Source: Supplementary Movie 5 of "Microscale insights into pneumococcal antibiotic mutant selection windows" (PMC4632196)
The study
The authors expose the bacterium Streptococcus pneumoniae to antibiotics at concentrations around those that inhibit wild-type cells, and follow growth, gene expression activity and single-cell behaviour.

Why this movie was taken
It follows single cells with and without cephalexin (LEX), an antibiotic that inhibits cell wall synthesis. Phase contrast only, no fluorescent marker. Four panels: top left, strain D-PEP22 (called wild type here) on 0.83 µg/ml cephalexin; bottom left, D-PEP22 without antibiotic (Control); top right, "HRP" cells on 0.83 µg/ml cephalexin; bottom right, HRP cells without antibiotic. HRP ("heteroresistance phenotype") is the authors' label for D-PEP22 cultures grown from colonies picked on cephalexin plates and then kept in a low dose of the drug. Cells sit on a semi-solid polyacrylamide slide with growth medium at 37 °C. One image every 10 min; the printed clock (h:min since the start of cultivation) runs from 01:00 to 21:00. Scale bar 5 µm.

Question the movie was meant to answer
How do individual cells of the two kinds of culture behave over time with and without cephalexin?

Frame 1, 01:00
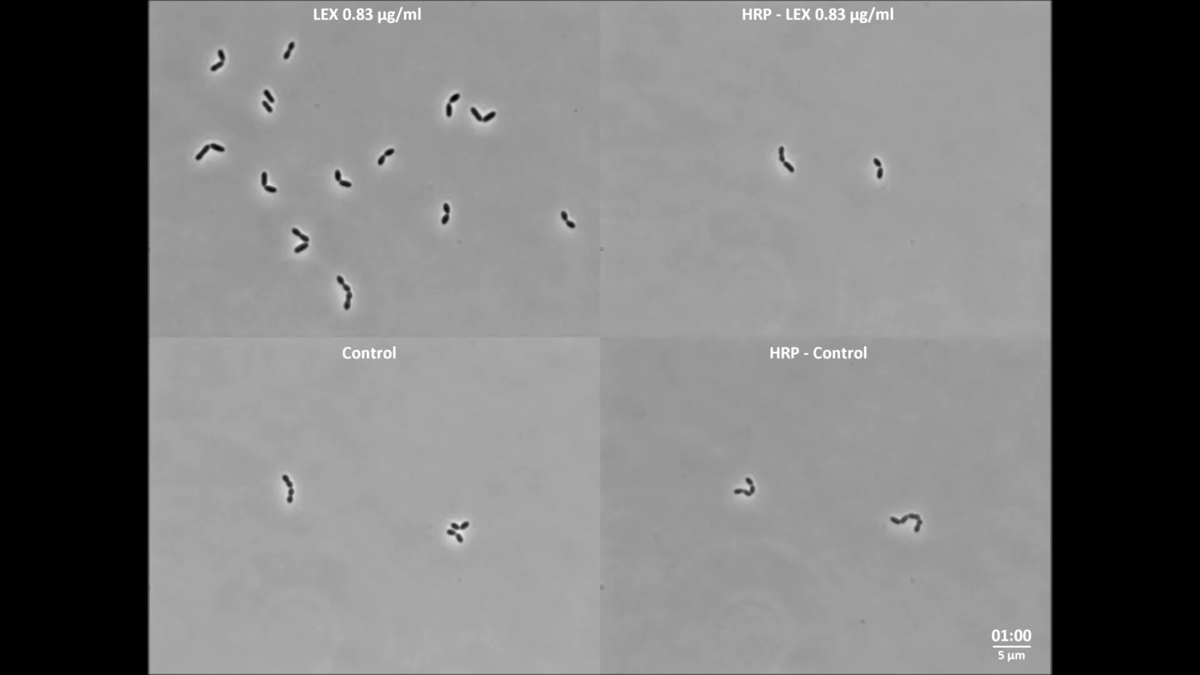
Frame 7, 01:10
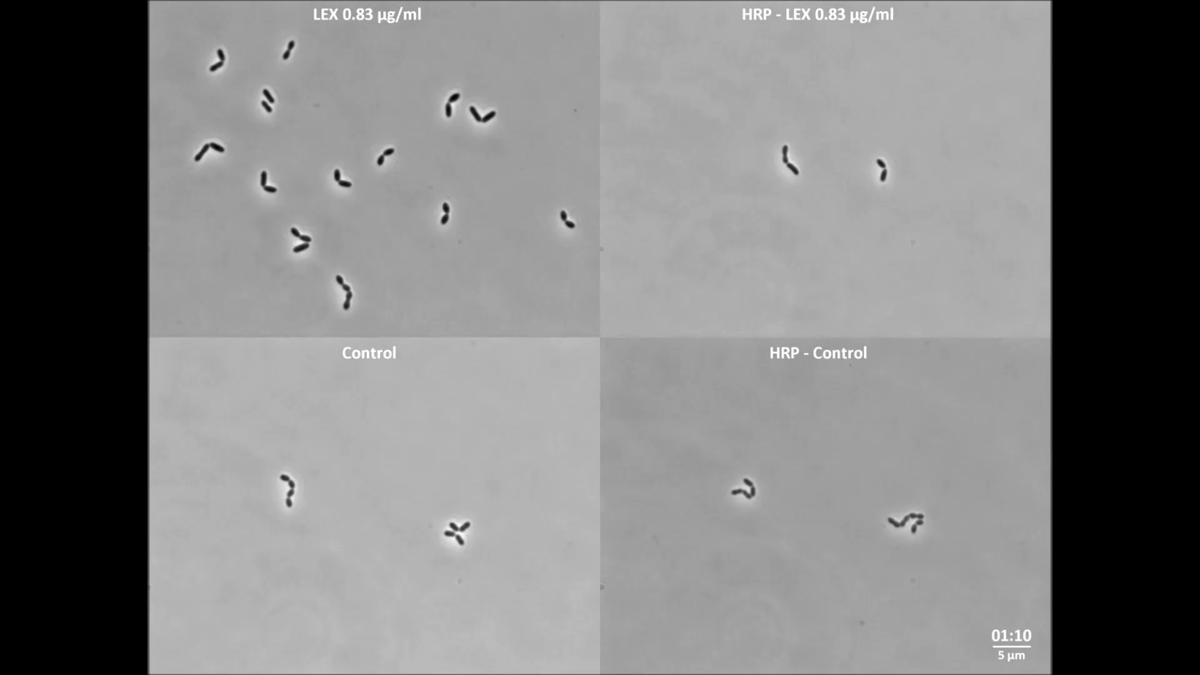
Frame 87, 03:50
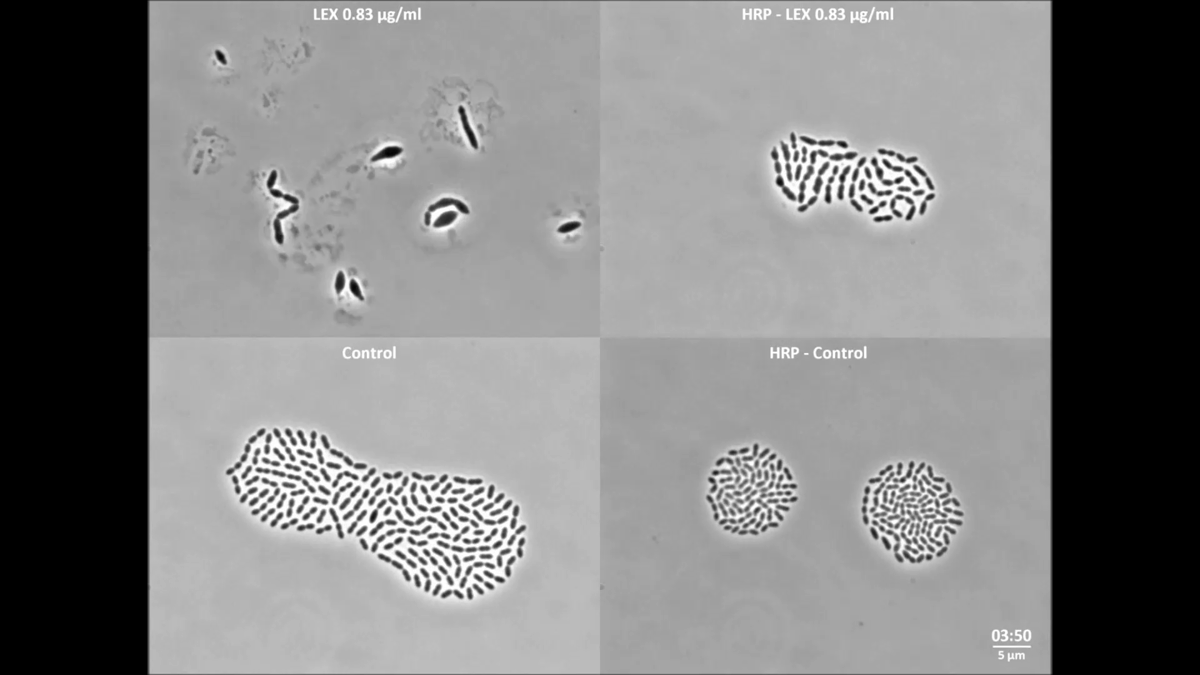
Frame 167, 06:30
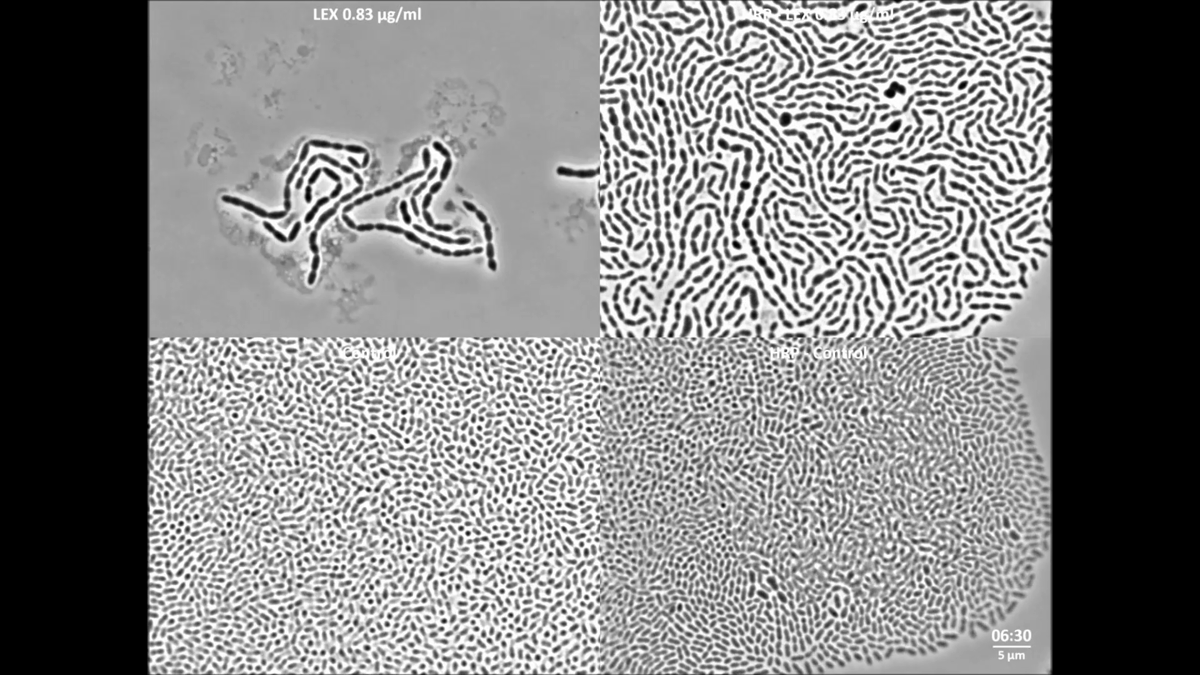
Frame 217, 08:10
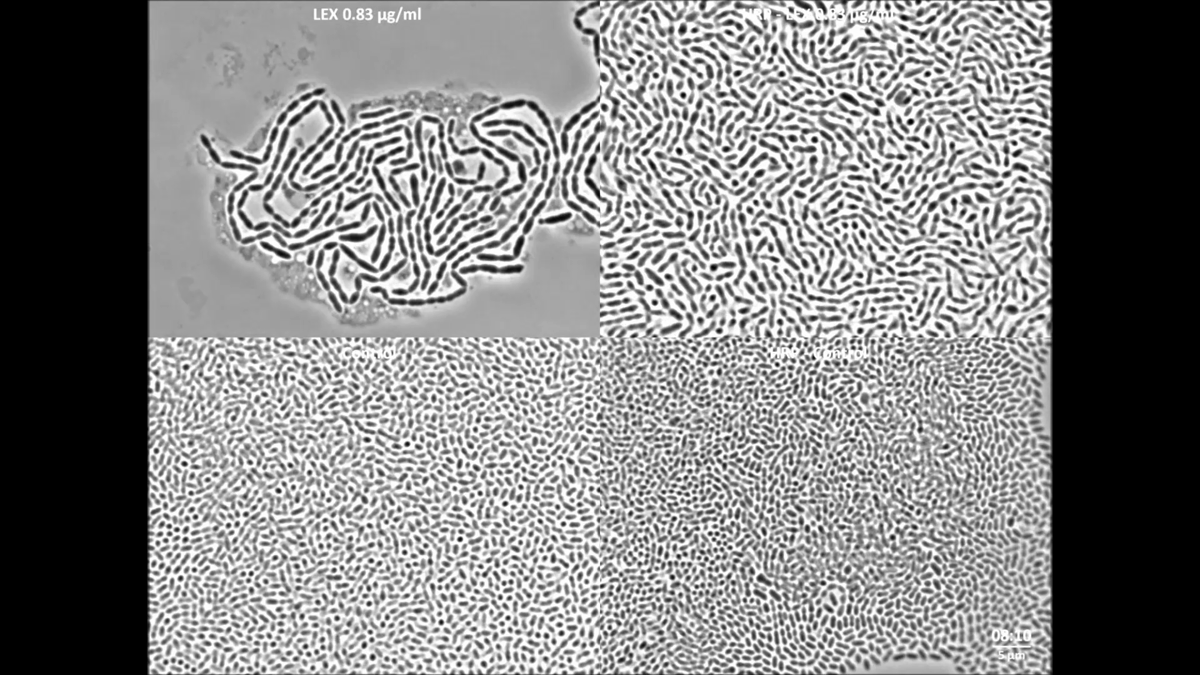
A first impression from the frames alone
Survivors are too frequent, and arise in too many places, for one rare mutation. Seen: of roughly a dozen small groups at 01:00, two still hold a constricting cell that founds a chain, and a further chain enters from outside by about 05:10. Both local founders begin constricting within about half an hour of each other (about 02:50 and 03:10), while their neighbours remain smooth and lyse. Inference: so high a frequency and such similar timing fit a physiological switch or a spread of septal PBP activity better than new mutations. A pre-existing subpopulation in the inoculum is also possible.

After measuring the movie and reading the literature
Few bacteria survive cephalexin; already explained by authors
On a barely inhibitory dose of cephalexin, two of about 28 pneumococci in view survive and found chains while the rest burst, too many for a rare new mutation, and the authors of the movie had already reached that conclusion and tested it on other cultures.

What cannot be tested comes first: nobody sequenced or re-exposed the cells in this movie, and septal synthesis was not labelled. The movie gives fates, not causes, from one field.

Pneumococci placed on 0.83 µg/ml cephalexin grow, often swell at midcell, and mostly burst. The panel starts with 13 groups, about 28 cells. Eleven groups are debris by about 05:00. Two leave progeny, each through one cell: 2 of 28, or 7% with an interval of 0.9-24%. First constrictions appear at about 02:50 and 03:20. A chain tip enters from the right at about 05:10 and others later; their founders are out of view and were not counted.

One part of the description is wrong. Some neighbours do constrict, and one divides, before bursting. Cells within a surviving chain also burst. On ampicillin, similar chains form and all die. Constriction therefore does not guarantee survival, and width at 02:40 did not pick out the founders.

The inference is partly supported. At assumed mutant frequencies of 1e-4 or lower, two resistant cells among 28 would be extremely unlikely. Scatter is weaker evidence, because one clone could land in many places. Shared timing is weak too, since all cells met the drug together. The proposed septal enzyme cause is untested.

The paper already makes the argument. It reports few cells growing out among many lysing, marks one founder in Fig. 3e, and proposes epigenetic inheritance because high fractions showed the phenotype. On other cultures it sequenced six isolates, two of them unchanged, and showed reversion without drug. It also weighed pre-existing variants and favoured induction. Two points cut the other way: two of six isolates had different glmS changes, although their revertants kept them, and plates at 0.83 gave nearly full counts, which the authors attribute to possible differences between plates and liquid.

What is left is small. In both surviving groups the founder's sister burst. I tested how much that means: with independent fates it would occur 96% of the time, so it excludes only near-complete inheritance of a pre-existing state and does not favour induction over chance.

Among related conditions, lasting survival among lysing neighbours recurs in the capsule-less strain, in one of three microcolonies, but not on ampicillin. Overall: survivors are real, the case against a rare mutation is sound, and it is in the source paper.

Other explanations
1) Chance survival near a lysis threshold, no distinct state: about 25%. For: lysis inside a surviving chain, doomed neighbours constrict, ampicillin chains form then die, discordant sisters expected by chance. Against: HRP cultures grow without the parental lag, and HRP groups show no such loss.
2) Pre-existing non-genetic subpopulation: about 25%. For: separate sites. Against: 0 of 2 founders has a surviving sister, weakly; identical susceptibility of HRP cultures from four drug levels, from which the authors infer induction.
3) Pre-existing mutant clone in the pre-culture: about 8%. One clone can seed many places, so scatter does not refute it. Against: percent-level frequency, reversion, 2 of 6 unchanged genomes.
4) Independent new mutations: under 1%, from frequency.
5) Uneven drug in the gel: about 5% as sole cause. The authors note variable slide saturation. Against: survivors and lysing sisters touch.
Drug-induced switching takes the remainder, about 35%; items 2 and induction together make the 60%.

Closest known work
Nearest: PMC4632196 (opened, source): same strain, drug, field and conclusion, plus sequencing, reversion and plating. Left as new: only a fate count and the opposite fates of two sister pairs.
PMC10333910 (opened at passages): E. coli on beta-lactam, lysis probability rises with filament length; cell-to-cell variation; no inherited survivor state in the passages read.
Not opened, search listings only: PMC5559607, fast divergence of E. coli sister cells; PMC10019249, inducible macrolide heteroresistance in pneumococcus, different drug; PMC7431077 and PMC9065960, chance establishment of single genetically resistant cells.

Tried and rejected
Cell width as predictor of survival: founders mid-range. Constriction as a founder mark: rejected, doomed neighbours constrict. Incoming chain as a third founder: origin out of view, and the right-edge pair at (568,220) lysed, so not its source. Sister discordance as strong evidence for induction: rejected, expected by chance in 96%. Plating survival as a check on 7%: not comparable, and on its face it goes the other way, near full CFU at 0.83.

